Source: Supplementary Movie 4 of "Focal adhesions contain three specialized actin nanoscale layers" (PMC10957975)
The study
The authors use human osteosarcoma (U2OS) cells to ask where two tropomyosins, Tpm1.6 and Tpm3.2 (proteins that bind along actin filaments), sit in focal adhesions, the protein assemblies that link a cell to the matrix beneath it. They compare wild-type cells with cells in which Tpm1 or Tpm3 is knocked out.

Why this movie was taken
It is the wild-type reference for matching movies of Tpm1 and Tpm3 knockout cells. One cell on fibronectin-coated glass is shown in two panels. Left: LifeAct-TagGFP2, which labels actin filaments. Right: miRFP670-paxillin, which labels focal adhesions. Both are shown in grey. Ring-TIRF microscopy lights only a thin layer next to the glass, so structures higher in the cell are dim or not seen. One image every 30 s; the printed clock runs from 0.0 to 59.5 min. Scale bar 10 µm.

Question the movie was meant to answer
How do focal adhesions behave over time in a wild-type cell, where are they in the cell, and how long do they last?

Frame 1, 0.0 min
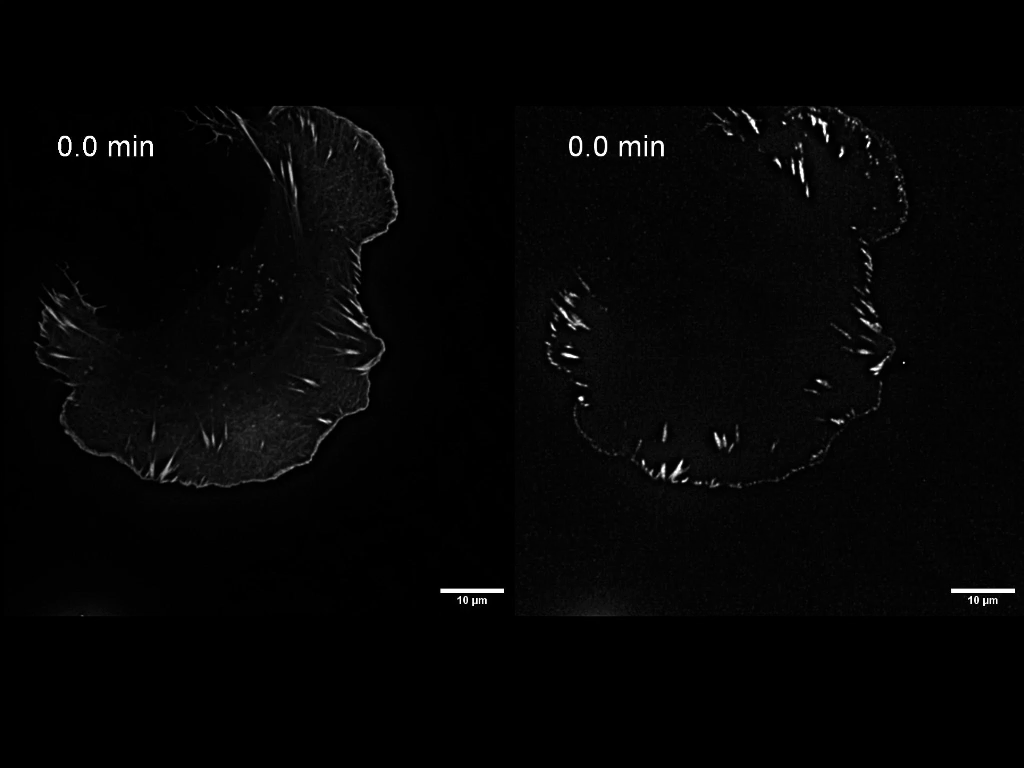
This U2OS cell grips fibronectin through integrins, which recruit paxillin and other adaptors into focal adhesions and couple them to actin. From other work, Arp2/3-driven polymerization pushes the lamellipodium forward, and small nascent adhesions form beneath it. Most dissolve within minutes, while some elongate as myosin II pulls on the actin network linked to them. Tropomyosins coat actin bundles and help set which myosins and crosslinkers can act there. This wild-type cell gives the baseline for where adhesions form, how far they mature and how long they last.

The cell is already well spread as a crescent and holds adhesions of apparently different ages. A thin LifeAct rim backed by a fine actin meshwork outlines its broad convex lobes, and paxillin dots line that rim, as expected of nascent adhesions under a lamellipodium. Longer paxillin plaques, some several micrometres behind the edge, coincide with the outer ends of actin bundles. These bundles fade inward, probably because they are dorsal stress fibres climbing out of the thin illuminated layer; such fibres lack myosin II themselves and are pulled through contractile arcs (PMC4714978). The cell body along the inner side is dim, whereas the space inside the crescent is as dark as bare glass, so the cell probably does not touch the glass there. Along the left flank and the upper end, which the field cuts off, branching actin strands beside dense elongated adhesions suggest edges that have retracted. A single frame cannot establish which edges are moving or how old any adhesion is.

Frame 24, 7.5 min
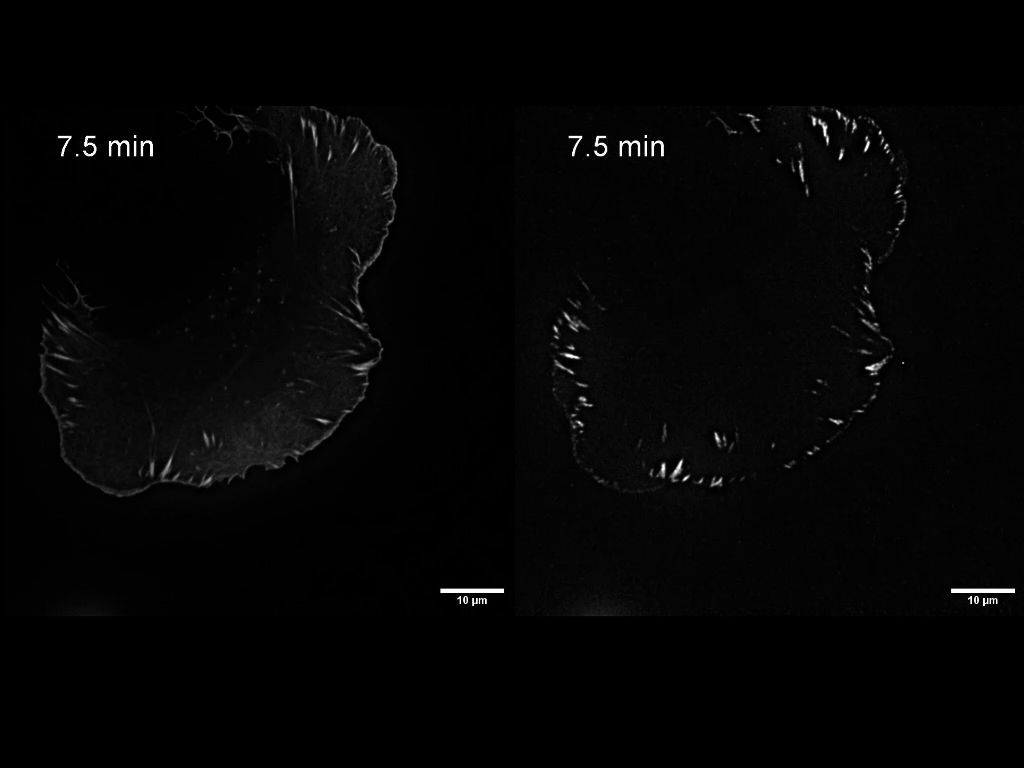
The cell is advancing some edges while withdrawing others, and many of its adhesions are turning over. Probably through Arp2/3-driven polymerization, the lower left lobe pushes out about 5 µm and fills the notch below the left flank, while fine paxillin dots appear beneath its new rim. The right side of the bottom edge instead pulls back about 2 µm. Its dotted rim gives way to fewer, longer plaques with short actin bundles and a margin scalloped between them, as expected where myosin pulls membrane back between points that still grip. The upper right lobe hardly advances and gains similar plaques.

At the upper concave margin, actin bundles and several large adhesions disappear, leaving branched retraction fibres. At 2 to 3.5 min one remaining bundle continues into a long, faint arc along the inner side of the right flank. By 7.5 min the arc has nearly gone, so the cell is probably losing a contractile link as this margin lets go. The upper tip of the left flank also retracts onto fibres.

Adhesions behind the bottom edge stay in place, so the edge moves relative to them. A pair of plaques about 7 µm behind the middle of that edge, the central pair, has lasted at least 7.5 min but has lost roughly 40% of its paxillin signal while several neighbours also fade. Paxillin over the whole cell falls far less, so this is mainly disassembly rather than bleaching.

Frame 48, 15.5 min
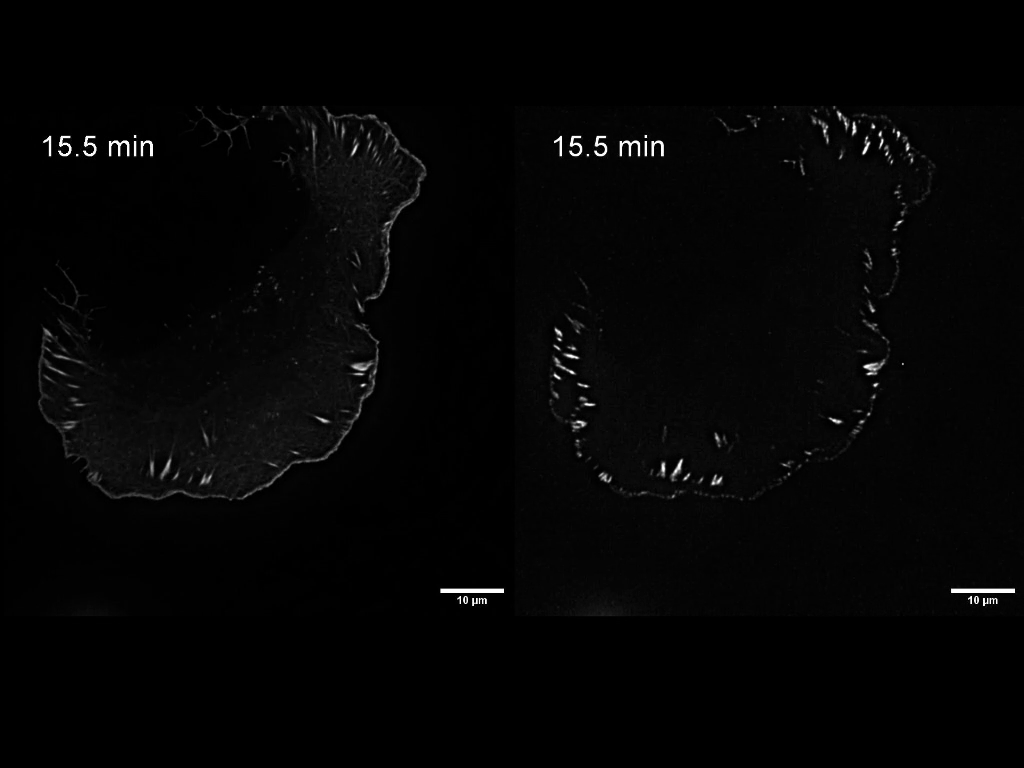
The cell restarts protrusion along the bottom edge it had withdrawn while gripping the same anchors. A thin actin sheet emerges from the scalloped stretch by about 9 to 10 min, then spreads sideways past the large paxillin plaques. These hold position and end up 2 to 3 µm behind a new dotted rim. Adhesions thus become "internal" by being overtaken, probably as Arp2/3 activity propagates along the membrane. The upper right lobe advances about 4 µm, with elongated plaques behind fresh dots, and a small new lobe fills part of the concave right side.

Elsewhere, protrusion halts: the lower left corner pulls back 2 to 3 µm and its fine dots give way to fewer, denser plaques, one of which appears by about 10 min and grows steadily. At the upper concave margin, the long actin bundle disappears and its adhesion shrinks to remnants on retraction fibres. A small actin sheet opens on the inner side of the left flank at 12.5 to 14.5 min, then collapses into fibres, so a brief attempt to protrude there fails.

The central pair dims further but has now lasted at least 15.5 min. Because neighbouring plaques stay bright, bleaching alone is unlikely to explain that dimming; slow disassembly is more likely.

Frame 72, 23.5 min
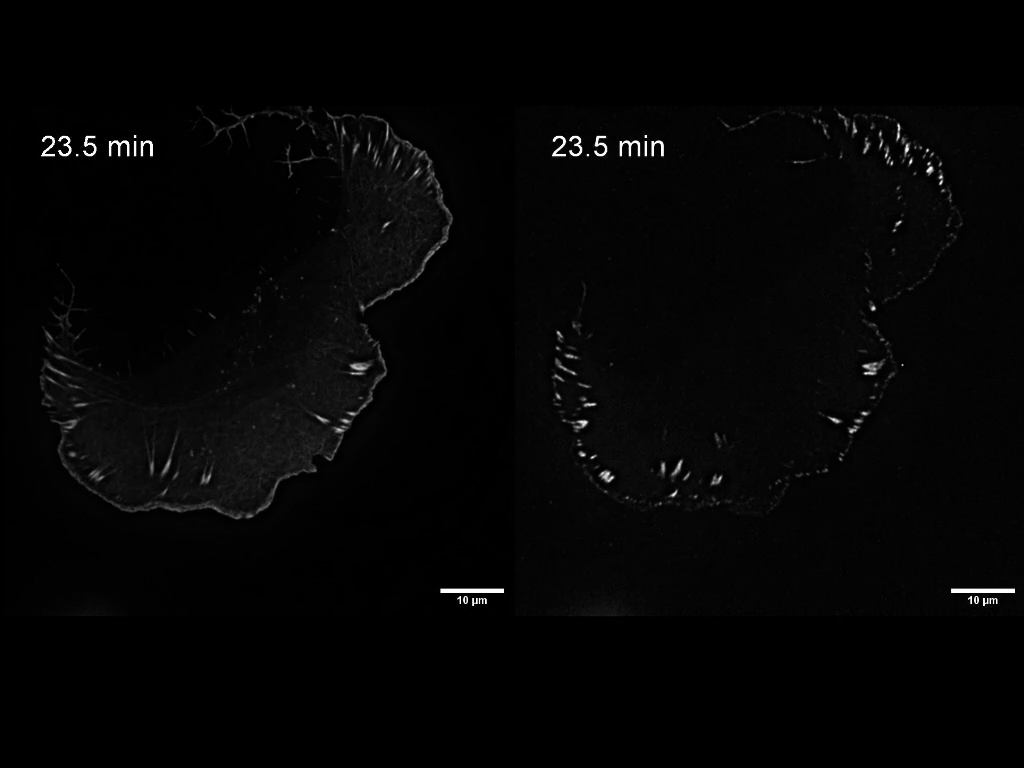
The cell now puts its strongest protrusion into the right side of the upper right lobe. The lamellipodium sweeps steadily across the concavity, absorbing the small lobe and advancing about 9 µm, roughly 1 µm/min, until an adhered notch stops it from below. Adhesions at the former rim mostly fade as actin passes them, but one plaque with a short actin bundle survives inside the lobe. The advancing rim carries only faint paxillin dots, whereas nearby at the top, where the edge barely moves, similar dots become bright plaques. This fits maturation where protrusion slows and pulling continues.

The bottom edge and lower left corner also advance, leaving more plaques internal; the lower right edge extends, then partly pulls back. Actin bundles lengthen inward from the persistent bottom plaques, probably dorsal stress fibres elongating, although flattening into the illuminated layer could contribute. These plaques nevertheless lose about a quarter of their paxillin, so a longer bundle does not mean a growing adhesion. From about 17.5 min a faint curved bundle also appears between the left-flank plaques and the cell's middle, resembling a transverse arc joined to adhesions. The central pair remains, very dim, at 23.5 min. Retraction continues along the upper concave margin, leaving longer fibres.

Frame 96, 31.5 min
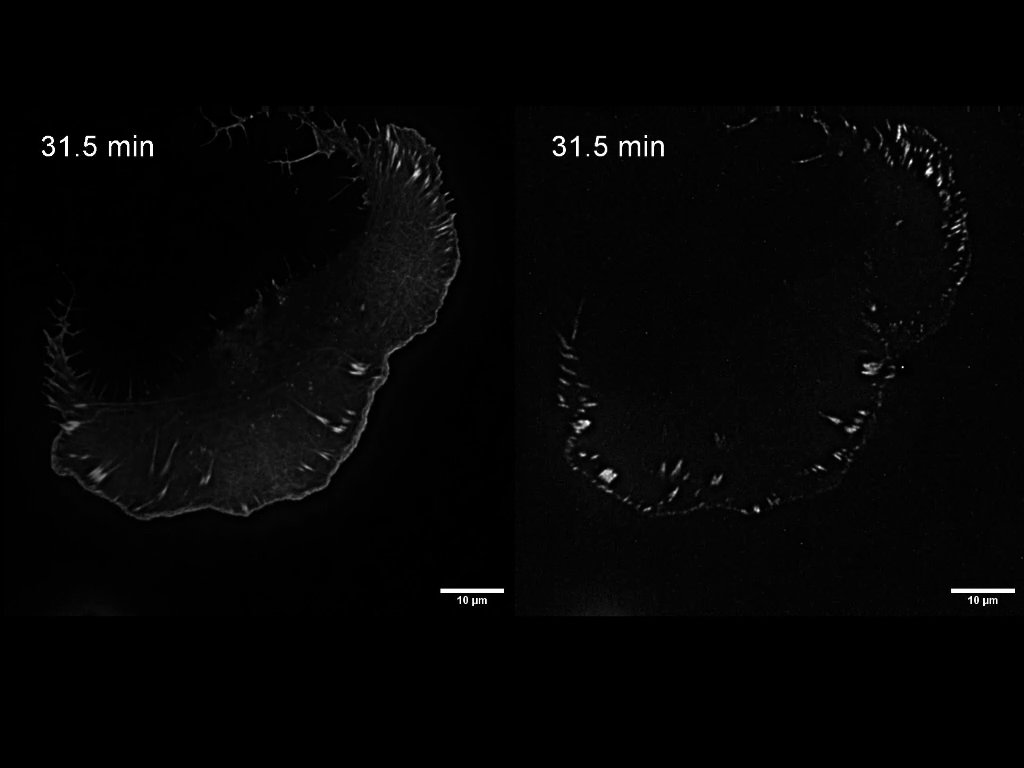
The cell closes two concavities in its advancing edge, then strengthens its grip where protrusion slows. The lamellipodium fills the lower right notch by about 27.5 min, and short actin bundles with paxillin plaques form just inside the filled stretch. The lower face of the upper right lobe sweeps about 8 µm across the gap below it, and between 30 and 31.5 min the remaining notch fills by about 3 µm. Fine paxillin dots lie in the new ground, and the small adhesion that had held the notch becomes internal and fades. The far side of the gap barely moves before the end, so the branched actin probably spread mainly from the lobe once the membrane was no longer pinned there.

The right face of the upper lobe slows, gaining 1 to 3 µm, and its faint dots elongate into plaques joined to short actin bundles. This supports the earlier link between slowing and maturation. The lobe's internal plaque nearly disappears and loses its bundle. The internal bottom plaques hold position but lose more than half of their paxillin, the right-side plaques also dim, and the central pair is barely visible at 31.5 min; the lower left plaque stays bright, so bleaching is not the cause.

Across the cell body, the faint arc is now a thin bundle about 40 µm long, from the left-flank plaques toward the right side at 25.5 to 29 min. It probably carries tension between the flanks. The upper left flank thins into retraction fibres, and short actin spikes fringe the inner border, suggesting that ventral membrane is peeling back there.

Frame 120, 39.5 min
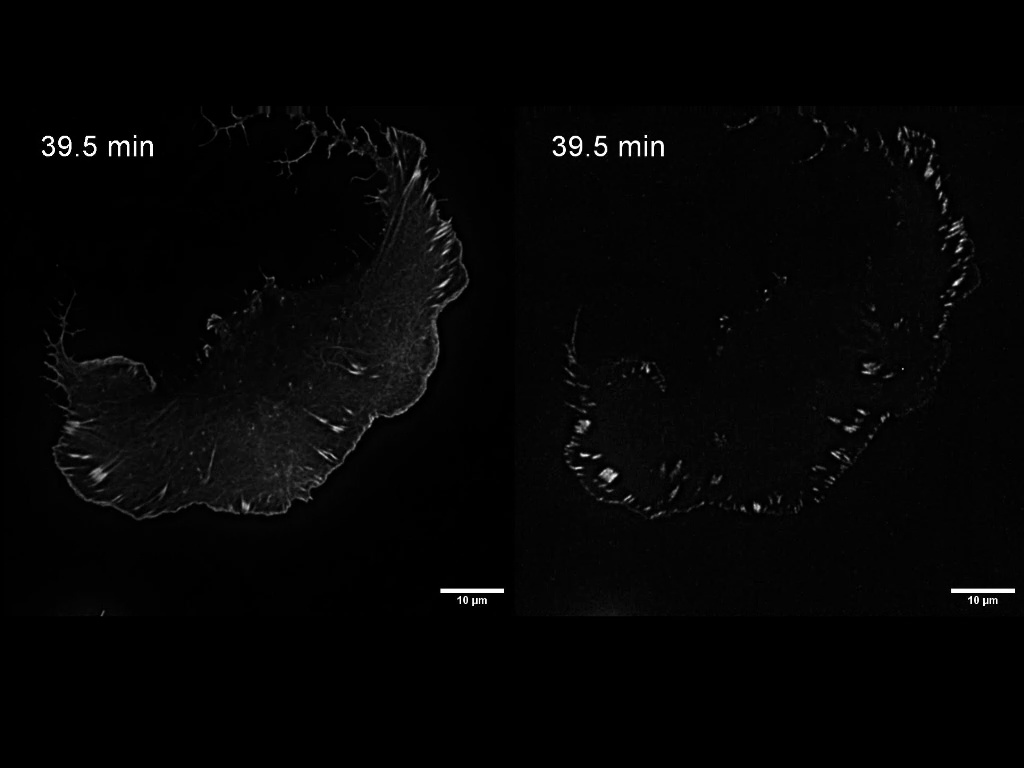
The cell redirects protrusion into two new fronts while slower edges grip. After the gap below the upper right lobe closes, the joined edge runs nearly straight at about 34 min, then bulges out as a new lobe. By 39.5 min this rim is 6 to 8 µm beyond the old notch. The large right-side plaque, present since 0.0 min and once close behind the edge, now lies about 12 µm inside and has lost half of its paxillin since 31.5 min; the small plaque that held the notch has nearly gone. The new rim's sparse, faint paxillin fits the earlier link between fast advance and immature adhesions.

A second lamellipodium emerges from about 33.5 min on the concave inner side of the left flank and gains a dotted paxillin border. The brief sheet seen there at 12.5 to 14.5 min failed, but this one persists, probably through local Rac–Arp2/3 activity. Small actin tufts with paxillin spots also appear farther along the inner border.

The lower right edge gains about 2 µm by 34 min, then gives back about 1 µm and becomes jagged around short plaques. The upper lobe narrows as its outer plaques strengthen and long actin bundles align along it, consistent with myosin tension. The long arc across the cell body is still clear at 38 min but hard to follow at 39.5 min, so this link has loosened or risen out of the illuminated layer. Internal bottom plaques dim further, yet the large lower left plaque stays bright; the central pair remains just detectable.

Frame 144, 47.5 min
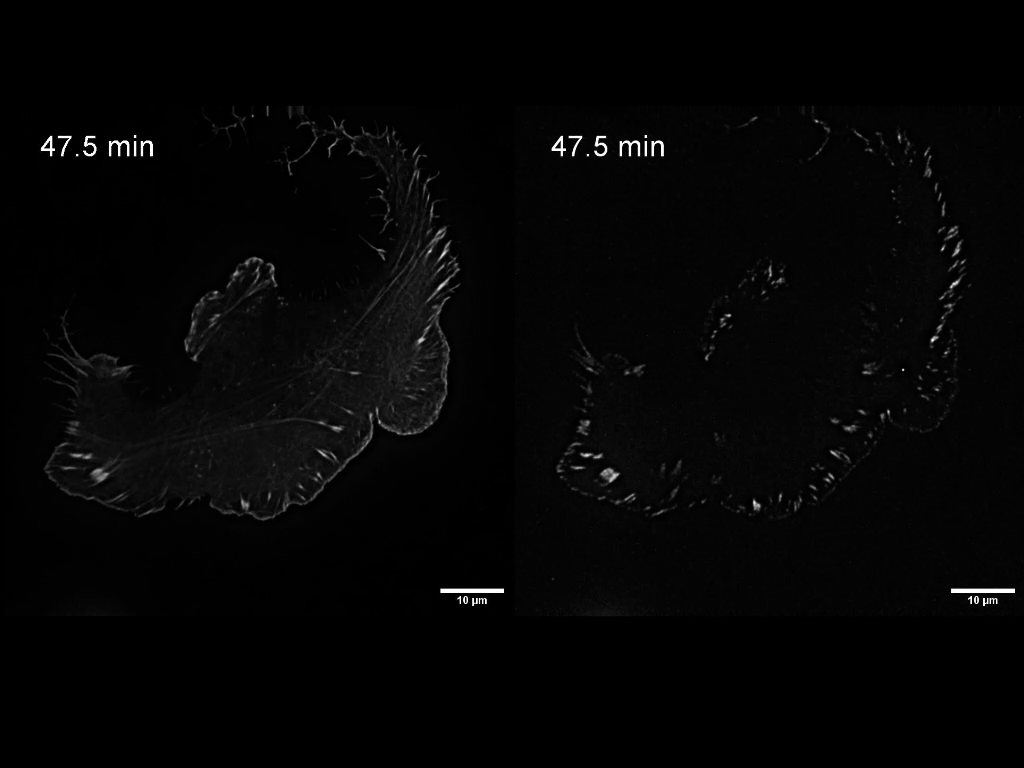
The cell opens a protrusion at its concave inner border while assembling long actin bundles across its body. Small actin patches beside paxillin spots, already present there at 39.5 min, enlarge from about 41 min and merge by 46 min into a ruffled sheet that has advanced 3 to 4 µm by 47.5 min. Its adhesions brighten and elongate, and bundles form inside the sheet. The left-flank inner lamellipodium instead collapses to a stub with fewer, denser plaques, so that restart lasted only about 10 min.

From about 43 min, a new long bundle appears on the left side of the body, where shorter fibres fan toward the left-flank plaque and the large lower left plaque. By 44.5 to 46 min it runs on to a pair of persistent lower right plaques. Others run from the upper lobe into the cell centre. In U2OS cells, arcs joined to dorsal fibres fuse into contractile ventral fibres (PMC4714978), and this is probably happening here, although flattening into the illuminated layer could reveal existing bundles. The upper lobe loses its smooth rim and grips through elongated plaques, consistent with increased tension.

Below it, the new lobe advances 2 to 3 µm and gains short plaques; the overtaken right-side plaque dims further. The jagged lower right edge resumes protrusion, and the large lower left plaque persists.

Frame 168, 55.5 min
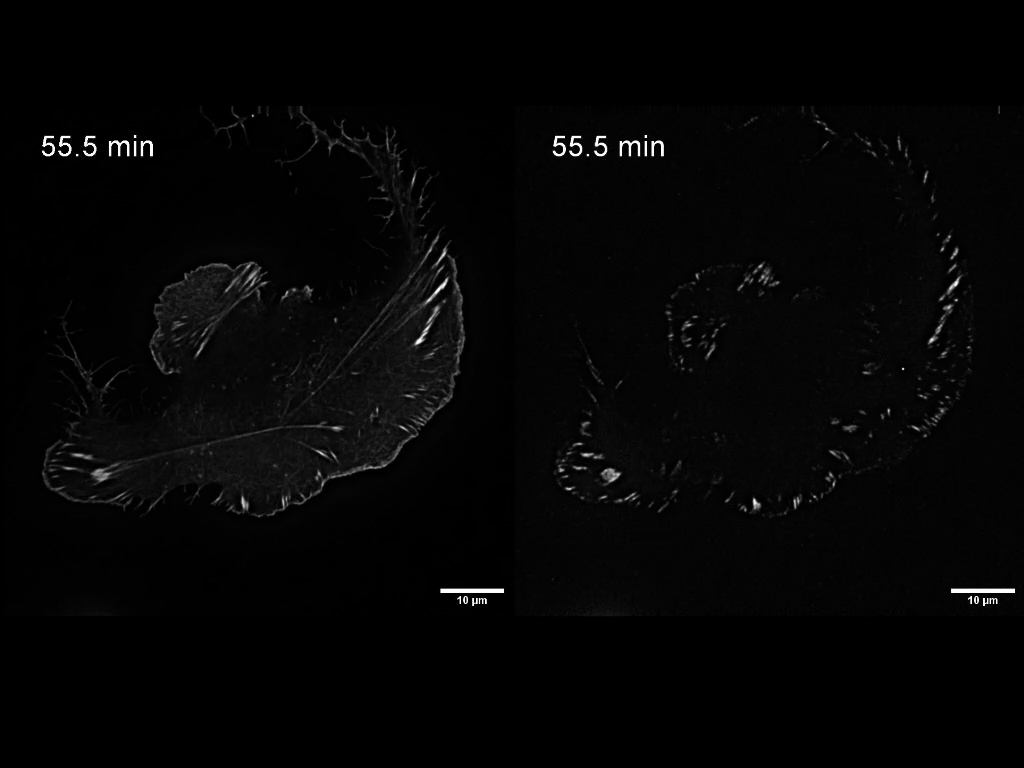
The cell links its edge adhesions through stress fibres while extending fronts on opposite sides. The long bundle from the lower right plaques straightens and sharpens. Between 47.5 and 51.5 min the main connection at its left end shifts from the left-flank plaque, which is losing paxillin, to the large lower left plaque. It then spans nearly 40 µm with adhesions apparently at both ends, as expected of a ventral stress fibre. A bundle from the upper lobe extends inward to meet its slight bend, so the two probably share tension.

The inner-border sheet fans out about 6 µm, with paxillin dots at its new rim and plaques with bundles left along its base. A tiny second protrusion opens beside it from about 53 min.

On the right, the notch fills by 51.5 min and leaves older plaques internal. Actin then spreads up past the upper lobe's plaques, several of which brighten with thick bundles: being overtaken does not always mean disassembly. Short plaques mature along the lobe's lower rim.

The left-flank stub collapses into retraction fibres, the upper arm thins and loses its long bundles, and the bottom edge becomes scalloped between plaques.

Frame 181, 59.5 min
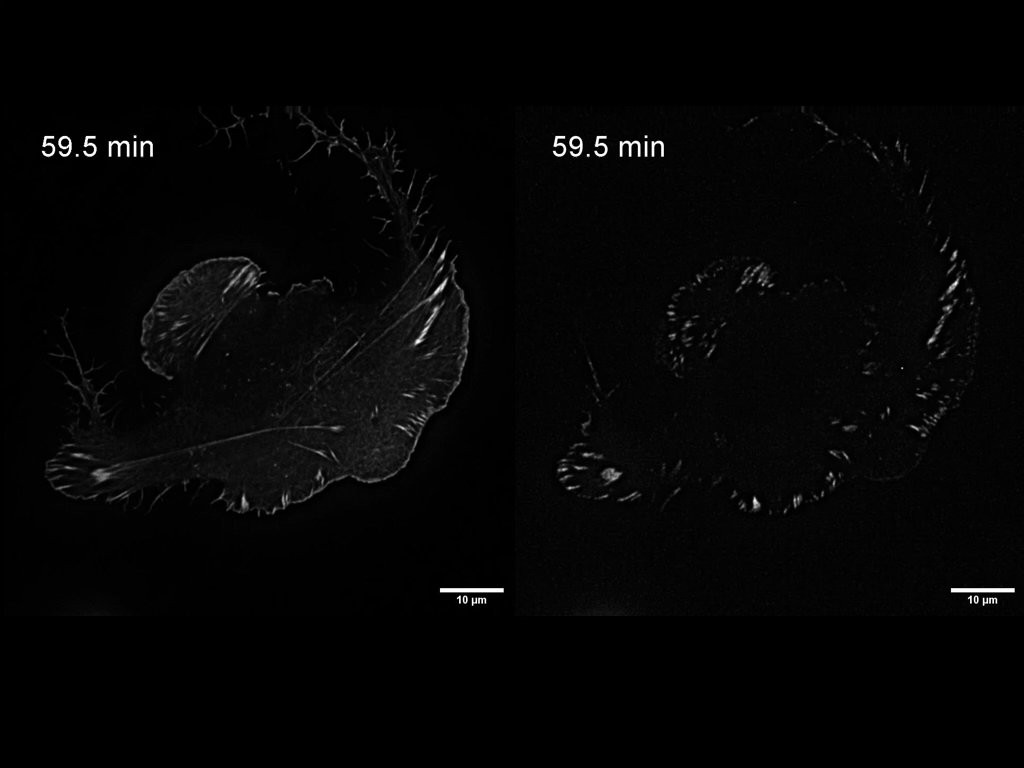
The cell ends the hour still protruding on two sides and keeping its strongest adhesions. A lamellipodium bulges about 2 µm from the lower right edge as a rounded lobe filled with fine actin meshwork. It carries very little paxillin, so its adhesions are probably too new or small to register. The inner-border sheet gains only 1 to 2 µm; its rim smooths, and its marginal dots become larger plaques with short radial actin bundles, again linking slow advance to maturation. The neighbouring small protrusion spreads sideways to about 10 µm with only faint paxillin.

The long ventral bundle and large lower left plaque persist, as do the overtaken plaques of the upper lobe. A lower right plaque beside the bundle's end has stayed in place for the whole hour, although it is now dim. The lobe's inward bundle looks broken only at 59.5 min, so rupture cannot be distinguished from lifting out of the illuminated layer.

This wild-type baseline is thus a mostly peripheral adhesion population: most paxillin spots last only minutes, whereas a few anchors persist for tens of minutes, some becoming internal.

